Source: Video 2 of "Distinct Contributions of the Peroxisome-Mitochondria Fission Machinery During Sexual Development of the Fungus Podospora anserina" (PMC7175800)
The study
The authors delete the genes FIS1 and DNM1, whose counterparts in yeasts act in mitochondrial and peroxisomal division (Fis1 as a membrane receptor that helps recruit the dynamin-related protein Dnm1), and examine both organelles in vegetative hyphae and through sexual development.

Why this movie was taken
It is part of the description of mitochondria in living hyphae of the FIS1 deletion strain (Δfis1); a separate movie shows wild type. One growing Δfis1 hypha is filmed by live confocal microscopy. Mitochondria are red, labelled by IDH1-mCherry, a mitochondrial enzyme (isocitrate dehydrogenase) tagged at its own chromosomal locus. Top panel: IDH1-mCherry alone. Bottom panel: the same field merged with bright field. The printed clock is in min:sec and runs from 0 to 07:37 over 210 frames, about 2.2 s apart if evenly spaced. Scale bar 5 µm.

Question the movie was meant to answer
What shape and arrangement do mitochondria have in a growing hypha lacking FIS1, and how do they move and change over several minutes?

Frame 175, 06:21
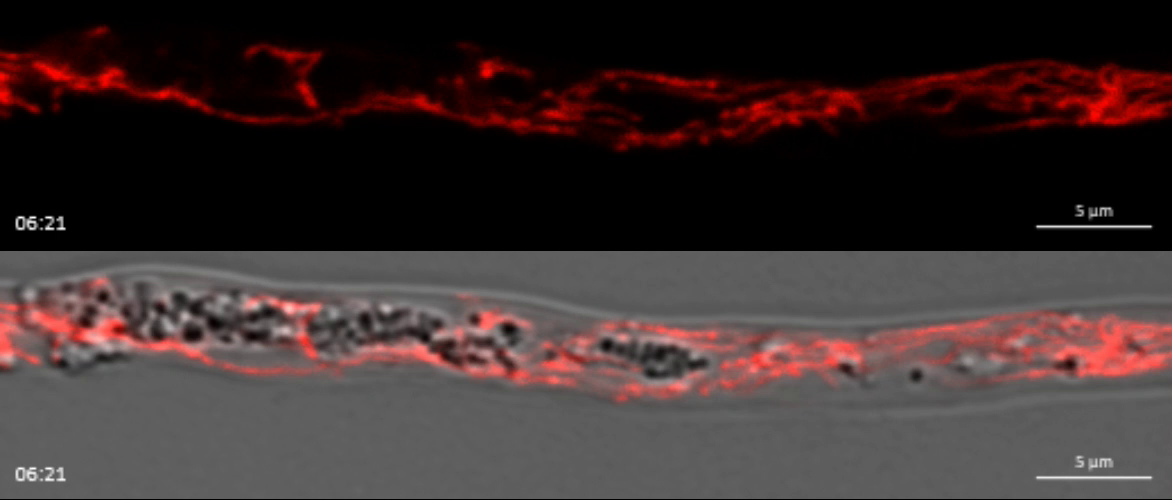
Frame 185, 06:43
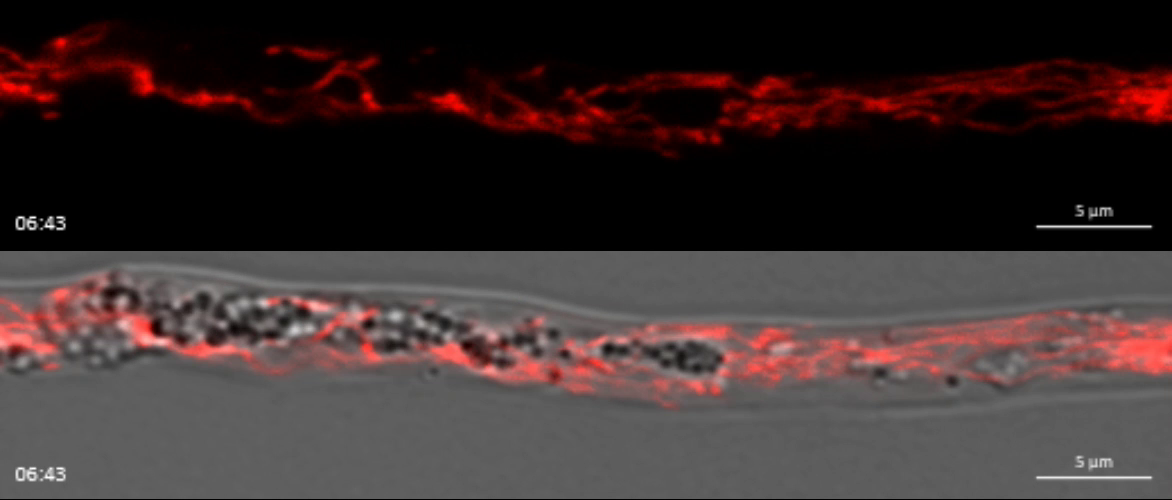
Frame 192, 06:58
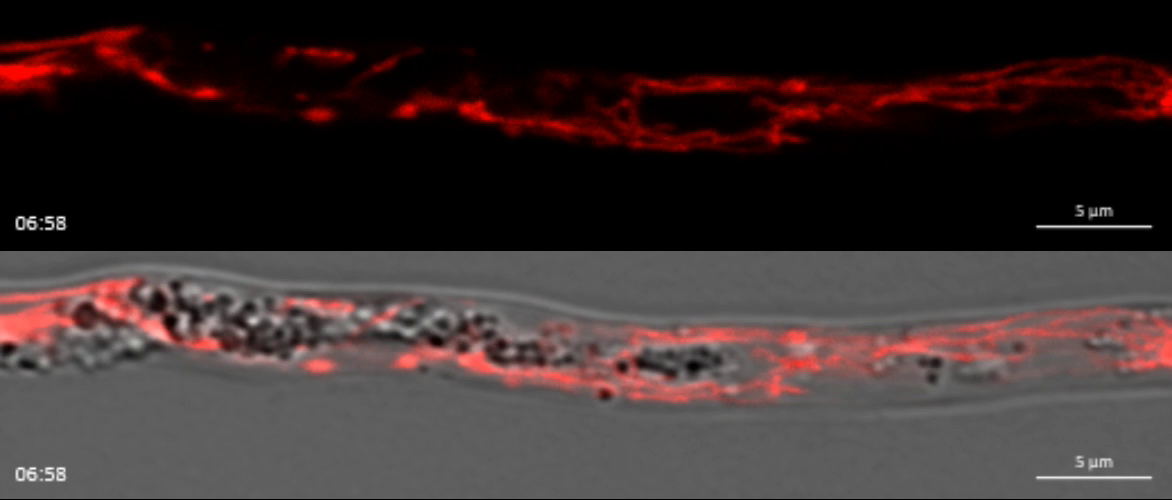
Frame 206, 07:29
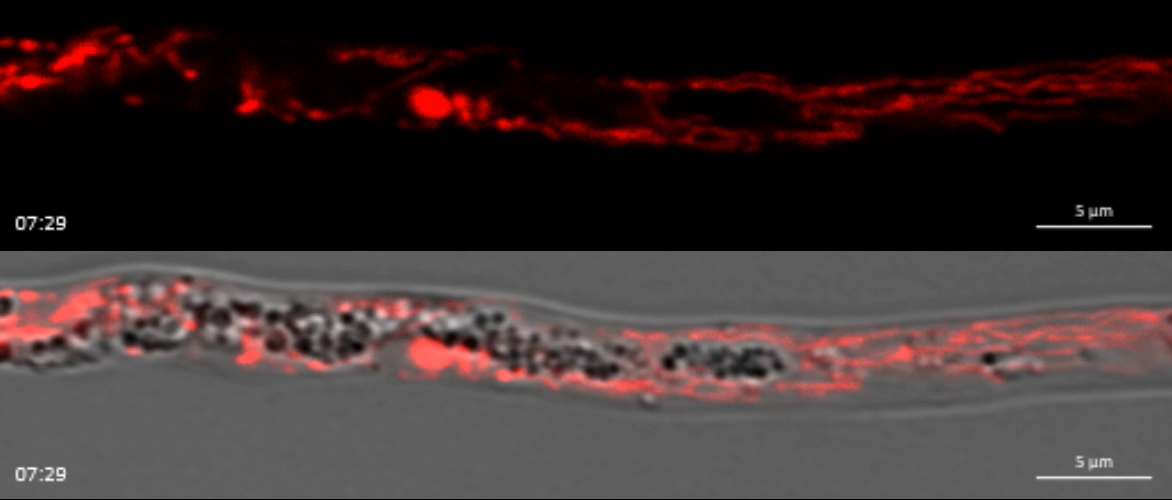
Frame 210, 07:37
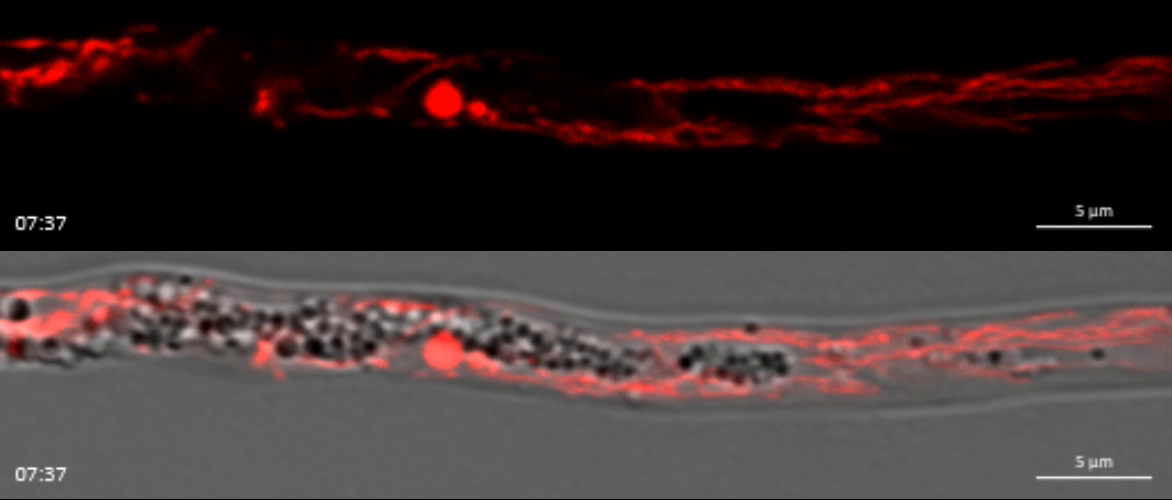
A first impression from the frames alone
A stretch of thin tubule becomes a bright matrix-filled sphere within seconds and stays spherical. Frames: at 06:58 only small bright pieces lie here. By 07:00 there is an oval about 1.2 µm wide, by 07:11 a ball about 1.6 µm wide, and it persists to 07:37 while other tubules stay thin. Its mean IDH1-mCherry signal rises as it forms. Established: large spherical mitochondria are known in P. anserina lacking FIS1 or DNM1 (PMC12427119), so the end form is known; filming its birth is the less usual part. Inference: if the tubule were about 0.4 µm thick (assumed, near the resolution limit), a 1.6 µm sphere needs the membrane of about 6 µm of tubule but the volume of about 17 µm. Rounding up membrane alone therefore would not supply the volume; matrix must flow in or water enter. The higher signal argues against water alone, although a thick body also looks brighter in a confocal slice.

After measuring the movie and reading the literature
A bright mitochondrial ball appears within seconds
In one filmed fungal hypha lacking a mitochondrial division protein, a small bright bead gave way to a ball about 1.5 micrometres wide in some 15 seconds; such balls were already known in this mutant, and without depth images the ball could partly have moved into focus.

Δfis1 hyphae of Podospora anserina, which cannot divide mitochondria normally, carry long tubules, bead chains and large spheres. Near the end of Supplementary Movie 2 one sphere appears: one event in one hypha. The test that would settle how, a z-stack, does not exist for this movie.

What is seen: frames 186-189 show only faint tubule. At frame 191 there is a bright bead of about 0.4 µm2; at 193 a teardrop of 1.4 µm2 with a tail on the lower tubule; at 195 a round body; at 198 a ball of about 2.1 µm2, 1.5 µm wide. This takes about 15 s. Local IDH1-mCherry signal rises from 36k to 284k grey units, a minimum because the core is clipped. The first reader's account needs two corrections: a bead came first, and the ball becomes oval at 203-208 before rounding again.

Formation in place is favoured, at about 60%. The stages run in order, the tail joins the tubule, and a modelled sphere shifted out of focus fails to give the sharp saturated body of frames 195-196. Against it, the largest step falls in a single frame interval, nearby signal does not fall, and at 198-200 the ball softens while bright-field contrast changes. Entry from another depth therefore keeps about one chance in four, and some late growth may be focus.

Matrix influx is not shown. Clipping, thin tubules under-filling the optical slice and an assumed tubule width make a volume budget unsafe; mine was inconclusive. Depolarisation, light stress, water entry and bead fusion are untested.

Large compact bodies occur in three of five other movies, all mutant, but only two independent hyphae; none shows a clean birth. None of 122 wild-type frames met the criterion, but that movie stays nearer the tip, so the control is weak. The Movie 2 ball lies about 56-57 µm behind the extrapolated mitochondrial front, close to the paper's 63.8 ± 13.3 µm for large Δdnm1 mitochondria, as expected for the known phenotype.

The source paper reports the end form (Figure 1B), weak MitoTracker labelling and bulges in Movie 5; the passages read do not mention this event. Supplementary Figure 4 was not opened. Related fungal papers describe globose mitochondria and transient constrictions. What remains new is one timed appearance, of modest interest until repeated with depth and unsaturated exposure.

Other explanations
1. Body moves into the focal plane, about 27%. For: apparently one optical slice; no compensating local loss; organelles flow past; a granule-free dome opens beneath the granules at the same time; dimming at 199 and wall-contrast change at 198-200. Against: bead precursor, tail on the tubule, sphere simulation, no bright-field change at 192-194.
2. Fusion or coalescence of beads as the main cause, about 10%. For: beads beside it, contact at 203-208, and more clipped pixels at 210 (498) than at 202 (137). Against: neighbourhood signal does not fall at 192-198.
3. Osmotic, depolarisation or light-induced swelling: a possible driver of the best explanation, not a separable alternative. For: the paper finds large spheres poorly stained by MitoTracker, and the event comes after about 7 min of scanning. Against water alone: intensity does not dilute, but clipping and thin-tubule partial volume make this weak.
4. Splice, compression or display rescale, about 3%: field total 3.87M at 192 and 3.88M at 193; frame differences steady.

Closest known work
Nearest opened: PMC7175800 (source). Same strain, label and end form, and bulges between constrictions. What is left as new: a timed view of one sphere appearing from a bead, n = 1.
PMC12427119 (opened): P. anserina mdm10-1 also makes enlarged spherical and giant globose mitochondria and notes the same in Δdnm1/Δfis1; static end form in the passages read.
PMC9410301 (opened): Aspergillus nidulans ΔdnmA/ΔfisA show spontaneous, reversible constrictions, and round structures under H2O2, over minutes; authors suggest local depolarisation. Same class of shape change, not one large matrix ball.
Not opened: PMC5472732 (matrix constriction potentiated by Drp1 inhibition), PMC13627768 (pearling review: rapid tubule-to-beads), PMC7993880 (swollen mito-bulbs). The source also cites A. fumigatus Δdnm1/Δfis1 spheres (Neubauer 2015) and mammalian bulbs (Ban-Ishihara 2013), neither opened.

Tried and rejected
Splice or duplicated frames: not found. Bright-field focus: no change at 192-194, but wall contrast rises at 198-200, so late growth is not clean. Matrix budget in ±4 and ±8 µm windows: inconclusive; the core is clipped and material leaves the slice. The forward region loses about 211k (1394k to 1183k, frames 192-198) while the sphere gains about 182k, but the forward loss had begun earlier (1538k at frame 181), so it is not evidence of flow. The first reader's membrane/volume arithmetic was not adopted: it assumes a 0.4 µm tubule, and a bead precursor changes the start. Movie 6 as a second birth (0.20 to 1.3 µm2, frames 80-91): rejected, as it is at the image edge.

